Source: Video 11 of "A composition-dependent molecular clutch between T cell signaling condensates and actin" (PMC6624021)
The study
LAT, a transmembrane adaptor protein, forms condensates with binding partners such as Grb2 and Nck at the contact between a T cell and its activating surface (the immunological synapse). The authors use purified proteins and live cells to ask how the make-up of these condensates relates to actin.

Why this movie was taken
It is the vehicle control for an experiment with the formin inhibitor SMIFH2. A live Jurkat T cell was treated with DMSO for 5 min before activation on a fluid supported lipid bilayer coated with ICAM-1 and OKT3 (an antibody to CD3ε of the T cell receptor). TIRF microscopy shows the cell surface touching the bilayer. Magenta is LAT-mCherry; green is Nck-sfGFP; overlap looks white. Actin is not shown. Single merged panel, about 31 µm field of view, scale bar 5 µm. Frames are 5 s apart; the printed clock runs from 0 to 150 s in the usable frames.

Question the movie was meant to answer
In a control cell, where are the LAT and Nck signals across the contact, and how does each behave over time?

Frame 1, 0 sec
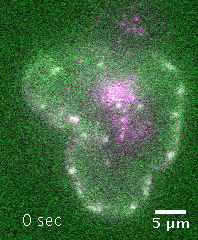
A Jurkat T cell is pressing its membrane onto a bilayer where OKT3 engages the T cell receptor and ICAM-1 engages the integrin LFA-1. From other work, receptor triggering leads ZAP-70 to phosphorylate LAT. Grb2 and SOS crosslink LAT into condensates, while Gads brings in SLP-76, which recruits Nck (PMC6336795) and through it WASP. WAVE2 drives most of the Arp2/3 branched actin at the cell edge, whereas WASP builds actin foci at receptor clusters (PMC6156151). Retrograde flow at the edge, and contracting formin-built actomyosin arcs further in, then carry clusters toward the centre. With DMSO alone the formins should remain active, so this cell sets the baseline for where LAT keeps or loses Nck.

The cell has already spread into a lobed contact more than 25 µm across, so time zero is probably not first touch. Discrete puncta carrying both LAT and Nck line much of its margin; a few more lie further inside. Near the middle, a broad patch is dominated by LAT but is not empty of Nck: Nck there is about twice its level elsewhere in the contact. The strands and haze just below it are the truly Nck-poor LAT. These could be clusters that have already moved inward, but the diffuse, elongated shapes also fit LAT on internal membranes close to the contact. One frame cannot decide; tracking individual edge puncta can.

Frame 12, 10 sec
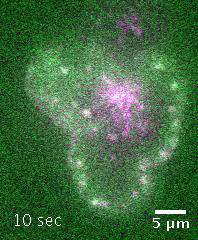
The cell is carrying its LAT-Nck condensates inward. Edge puncta on opposite sides of the contact converge, so this is centripetal transport rather than drift of the cell. The bright punctum at the notch moves about 2 µm in 10 s, and most others move 1-2 µm. That is roughly 0.1-0.2 µm/s, at or above the mean actin flow of 0.09 µm/s measured in Jurkat synapses, where speeds ranged up to 0.36 µm/s (PMC2912367), so the condensates are probably coupled to flowing actin, although actin is not imaged here. Along the upper right and the sides of the lower lobe the margin retreats less than the puncta, as expected if polymerization at the edge replaces actin swept inward. At the lower tip, margin and punctum retreat together by about 1 µm, so flow is not separable from retraction there.

Most moving puncta still hold both proteins. Two small interior ones look richer in LAT, possibly an early loss of Nck, but the balance flickers between frames: the notch punctum looks LAT-rich at 5 s and mixed again at 10 s. The central LAT patch spreads by about a third although none of the tracked edge puncta has reached it. That growth therefore cannot come from them, and internal membrane or closer contact at the centre becomes more plausible.

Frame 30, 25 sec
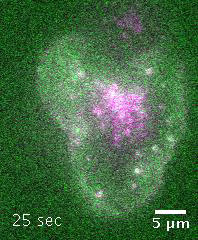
The cell may be starting to strip Nck from an inward-moving condensate, while its central LAT patch grows faster than deliveries can explain. The notch punctum travels about 2 µm (0.13 µm/s) to the border of the patch. By 25 s its Nck has fallen by about half and its LAT by about a third, so it looks LAT-rich at 20 and 25 s. Puncta further out still carry both proteins, which argues against general Nck bleaching, but this punctum also dipped and recovered earlier, so flicker is not excluded. If real, the loss would mean Nck and its partners unbind while LAT stays clustered, perhaps as the condensate passes from branched actin into actomyosin arcs; neither network is imaged here.

At the lower right, the margin fills outward while its puncta move inward, which supports flow within the contact. The upper-left lobe instead retracts about 2 µm, so its punctum's inward motion is partly retraction. Several right-flank puncta fade.

The patch spreads downward from about 29 to 42 µm² as its strand becomes indistinct, yet only the notch punctum has been tracked to it. In other work, vesicular LAT reaches the synapse after the first surface clusters form (PMC5964120), so internal membrane probably supplies much of this growth; the centre settling closer to the bilayer could also brighten it.

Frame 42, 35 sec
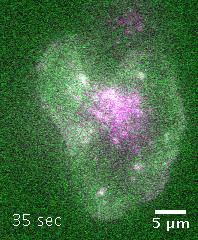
The cell appears to deliver its first tracked condensate to the centre: the notch punctum at the border of the LAT patch is no longer distinct from it by 35 s. Its Nck signal is visible again at 30 s, about equal to its LAT, so its earlier LAT-rich look was partial or passing and it probably reaches the patch still holding some Nck. One arrival of this size cannot account for a patch that has doubled in area since 0 s.

The two upper condensates move about 1 and 1.4 µm inward in 10 s and still carry both proteins 2-3 µm from the patch, so any Nck loss in them must come later or closer in. The upper-left lobe no longer retracts, so its condensate's motion now fits flow within the contact. The two lower condensates advance only about 0.5 µm or less while the lower margin pushes out by nearly 1 µm; transport is therefore uneven, perhaps because coupling to actin or flow speed varies locally. Several right-flank puncta fade and left-flank ones blur into a diffuse LAT-Nck area, through disassembly or membrane lifting from the bilayer.

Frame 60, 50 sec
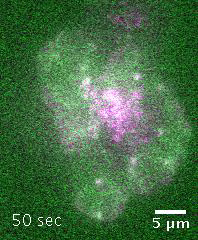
The cell keeps drawing LAT-Nck condensates inward, but the pace now depends on where they are. The two lower ones, still 4-7 µm outside the LAT patch, advance about 1.3 and 1.8 µm in 15 s (roughly 0.1 µm/s). The two upper ones near the patch cover only about 0.8 µm, perhaps because they have reached slower inner actin; in other Jurkat synapses actin flow slows toward the centre (PMC2912367). The lower pair's earlier lag was therefore temporary.

The upper-left condensate stretches toward the patch by 45 s, and by 50 s a LAT-rich bridge links the two while its outer head still holds both proteins. That fits Nck loss beginning at the inner side, though LAT spreading out from the patch could look the same. The upper-right condensate still carries Nck, which argues against general bleaching.

New or rebrightened puncta with Nck appear on the right flank by 45 s and at the lower margin by 50 s. The contact is also being remodelled: the right margin advances about 1 µm and the upper notch fills, while the upper-right lobe retracts about 2 µm. Total contact area hardly changes, so fresh contact that can trigger receptors is balanced by loss elsewhere.

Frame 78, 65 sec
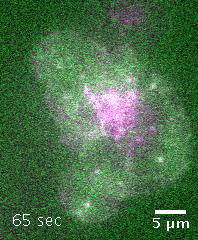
The cell now has several Nck-poor LAT puncta in the inner part of the contact, though not every change there is lasting. A small punctum inside the right flank stays LAT-rich from 50 to 65 s at 2-3.5 µm outside the LAT patch, and the lower-right condensate stretches, dims and has little detectable Nck by 65 s at about 3 µm. A neighbouring right-flank punctum loses Nck signal at 60 s but shows some again at 65 s, after moving about 1.2 µm. Nck loss can therefore begin before contact with the patch, as expected if a change of actin zone or a dissociation timer triggers it. In Jurkat cells on coverslip-bound antibody, Nck also leaves microclusters faster than Grb2 (PMC6336795), which supports a timer. More peripheral puncta on the right flank move inward about 1.1 µm and keep Nck, again arguing against general bleaching.

The upper-left condensate moves about 1.2 µm and becomes a LAT-rich spike joined to the patch, which supports delivery over outward spread. The patch's brightest core grows by about 40%, so it looks denser and better bounded.

The lower-left condensate continues at about 0.1 µm/s but dims. The lowest punctum moves obliquely as its lobe extends sideways, so its 2.5 µm shift is not flow alone.

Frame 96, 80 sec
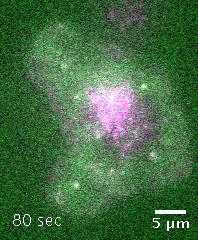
The cell keeps sweeping condensates inward, but Nck loss now looks less tied to a fixed distance from the centre. Two right-flank puncta move about 1.5 µm in 15 s (0.1 µm/s) and still carry both proteins, the upper one within about 2 µm of the LAT patch. At the patch's lower-left border, a compact punctum emerging from the diffuse left-flank area carries both proteins at 75 and 80 s, so Nck can survive all the way in. The lower-left condensate instead looks LAT-rich at 70 s and is only a diffuse smear by 80 s, still about 5 µm out. Condensate age or local actin structure may therefore matter as well as position, and some condensates probably disperse before delivery.

The lowest punctum moves about 3.5 µm and keeps Nck, but its lobe also slides sideways, so flow explains only part of this. Another Nck-bearing punctum brightens in the lower lobe by 75 s and moves inward.

The upper-right condensate and the upper-left spike blend into the patch, while LAT-rich puncta below it blur into a diffuse, Nck-poor skirt. This suggests merging at the centre, though dispersal remains possible. The upper-left lobe re-extends about 1.5 µm, so its earlier retraction was temporary.

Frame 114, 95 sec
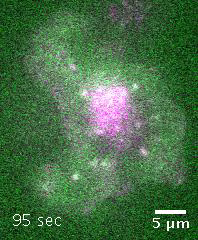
The cell keeps driving condensates inward from all sides, and they are losing Nck on different schedules. Tracked puncta in the upper-left lobe, right flank and lower lobe each move about 1.3-1.9 µm in 15 s (roughly 0.1 µm/s), even as the upper-left margin extends outward by about 1.5 µm. Flow within the contact therefore fits better than retraction there.

The lower-right condensate carries both proteins at 85 s, is strongly LAT-rich at 90 s and regains some Nck signal by 95 s. It is probably partly depleted, with exchange or noise blurring the step. By contrast, one condensate reaches the left border of the LAT patch and another comes within about 1 µm of its right border, both still holding Nck. Position alone clearly does not set the loss; age, phosphorylation or local actin could.

The patch narrows and its LAT skirt shrinks, consistent with actomyosin compacting central LAT, though membrane lifting or internal-membrane movement could do the same.

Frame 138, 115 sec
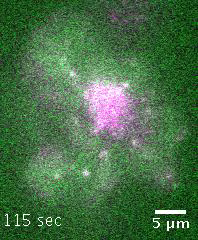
The cell keeps delivering condensates to the centre, and another arrives with Nck still bound. The upper-right condensate moves about 1.5 µm in 20 s, carries both proteins at 110 s and touches the corner of the LAT patch at 115 s. The one at the left border blends into the patch as its Nck becomes hard to distinguish. Loss at or after arrival is thus possible, although Nck is also raised throughout the upper part of the patch, which would hide what an arriving condensate keeps.

Below the patch, two neighbouring condensates draw into a LAT-rich arc, then a single compact punctum about 1.6 µm further in. That probably reflects coalescence, as LAT assemblies can do, but one may have dispersed. The lower-lobe condensate travels at about 0.09 µm/s and holds both proteins; its Nck share is lower only in the last frame, too briefly to call loss. The lower-right condensate again turns LAT-rich at 100 s, then dims with a mixed balance, so its depletion remains uncertain.

New or rebrightened puncta on the right flank and in the lower-left lobe suggest that peripheral signalling persists.

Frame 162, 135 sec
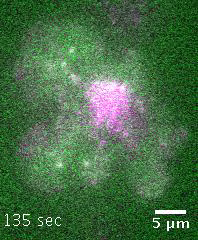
The cell now shows Nck loss concentrated in the last few micrometres before the centre. The compact punctum below the LAT patch carries both proteins at 115 s, then stays LAT-rich while moving about 1.6 µm inward, about 2-3.5 µm outside the patch. The lower-right condensate moves about 2 µm (0.1 µm/s) and is LAT-rich from 120 s as it nears the patch, so its earlier ambiguous depletion now looks real, although it also dims. Two condensates further out in the lower lobes travel inward more slowly, at roughly 0.05-0.1 µm/s, and keep Nck.

Loss is still not strictly positional. The upper-right condensate keeps Nck at the patch corner through about 130 s, and the patch's upper border still looks mixed as it blends in. The upper-left inner condensate slows to about 0.04 µm/s with both proteins, perhaps on slower or less coupled actin.

A new Nck-bearing punctum brightens behind it from 125 s, about 3 µm inside the margin, then moves inward. Condensates therefore probably still assemble in the outer contact, though membrane settling onto the bilayer could also bring one into view.

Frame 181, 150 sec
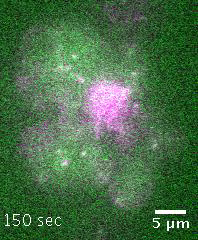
The cell completes delivery of its two most clearly Nck-depleted condensates. The compact LAT-rich punctum below the patch moves about 1.7 µm in 15 s (0.1 µm/s) and becomes a spur on its lower border, while the lower-right one is lost into that border. Loss of Nck therefore precedes merger here, with LAT retained in the spur.

Further out, the two lower-lobe condensates move inward about 0.7 and 1.7 µm and keep Nck, although their balance flickers. The upper-left inner condensate advances about 1 µm, so its earlier slowing was temporary; it looks more LAT-rich in the last frame just outside the patch, perhaps beginning to lose Nck. The lower-right lobe slides sideways, and puncta carrying both proteins brighten at the upper right and on the right flank from 145 s, so contact and condensate assembly remain dynamic.

Overall, control condensates generally carry both proteins peripherally and move inward. Averaged over all puncta, Nck relative to LAT is only about a sixth lower within 3 µm of the patch than beyond 4.5 µm; roughly a fifth of the inner puncta are strongly Nck-poor, twice the outer share, and several keep Nck to the patch. Actin flow probably carries them, but only the inhibitor comparison can test formin's role.

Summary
T cell receptor engagement at the bilayer drives LAT phosphorylation, and LAT condenses with its partners. In other work, Nck links these assemblies to WASP and branched actin, and actin flow carries them inward. At 0 s this cell has already spread, with condensates carrying both LAT and Nck lining much of its margin and a LAT-dominated patch near the middle. From 0 to 35 s the edge condensates converge and one merges with the patch, which meanwhile doubles in area, more than arrivals can explain. Around 65 s several inner puncta are LAT-rich while outer ones keep Nck. Transport is mostly about 0.1 µm/s, with local pauses, even as lobes extend, retract and slide. Condensates still carrying Nck touch the patch at 75 and 115 s. By 150 s two Nck-depleted condensates have joined its lower border, while scattered new or rebrightened puncta appear further out. Actin flow probably carries them, but actin was not imaged.

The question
LAT and Nck colocalize in condensates at the periphery. As these move inward, LAT persists and accumulates centrally, while Nck falls in some condensates but not all. Averaged over all puncta, the Nck signal relative to LAT is about a sixth lower within 3 µm of the patch than beyond 4.5 µm, and strongly Nck-poor puncta rise from about one in ten to one in five. The movie answers this clearly for overall distribution and partly for each condensate's history. The 0 s frame shows the starting pattern, 115-150 s show depletion followed by merger, and 65 s shows depleted inner and Nck-bearing outer condensates together. Some reach the patch with Nck (75, 115 s) and some disperse, so the loss has no single radius. The patch is not Nck-free: its upper part holds about twice the Nck of the surrounding contact, while its lower part and the skirt below are relatively Nck-poor. Noise and frame-to-frame flicker prevent precise timing. One control cell cannot establish formin's role.

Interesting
1. Condensates lose Nck at different distances from the centre. Condensate age, phosphorylation or local actin could set the timing; on coverslip-bound antibody Nck leaves microclusters faster than Grb2 (PMC6336795), which favours a timer. I am fairly confident of the variation, not its cause. Tracking Nck/LAT ratios alongside F-actin and a phosphotyrosine-binding reporter, with Nck photobleaching recovery, could separate these.

2. The central LAT patch exists before any tracked condensate arrives and doubles in area by 30-35 s, when only one has merged; its bright core then fills in until about 95 s while its outline narrows slightly. It may combine delivered condensates with vesicular LAT, which reaches the synapse after a lag (PMC5964120), or partly reflect membrane settling closer to the bilayer. Its growth is clear; its origin is uncertain. Photoconverting edge LAT, with membrane and vesicle markers and varied TIRF depth, would measure each contribution.

3. A separate Nck-poor LAT cluster beyond the upper margin fades and shifts from 0 to 150 s. It could be membrane poorly attached to the bilayer, a retained fragment or part of another cell. I am confident it is there, but not whose membrane it is. A membrane dye, interference reflection and a wider field would identify it.

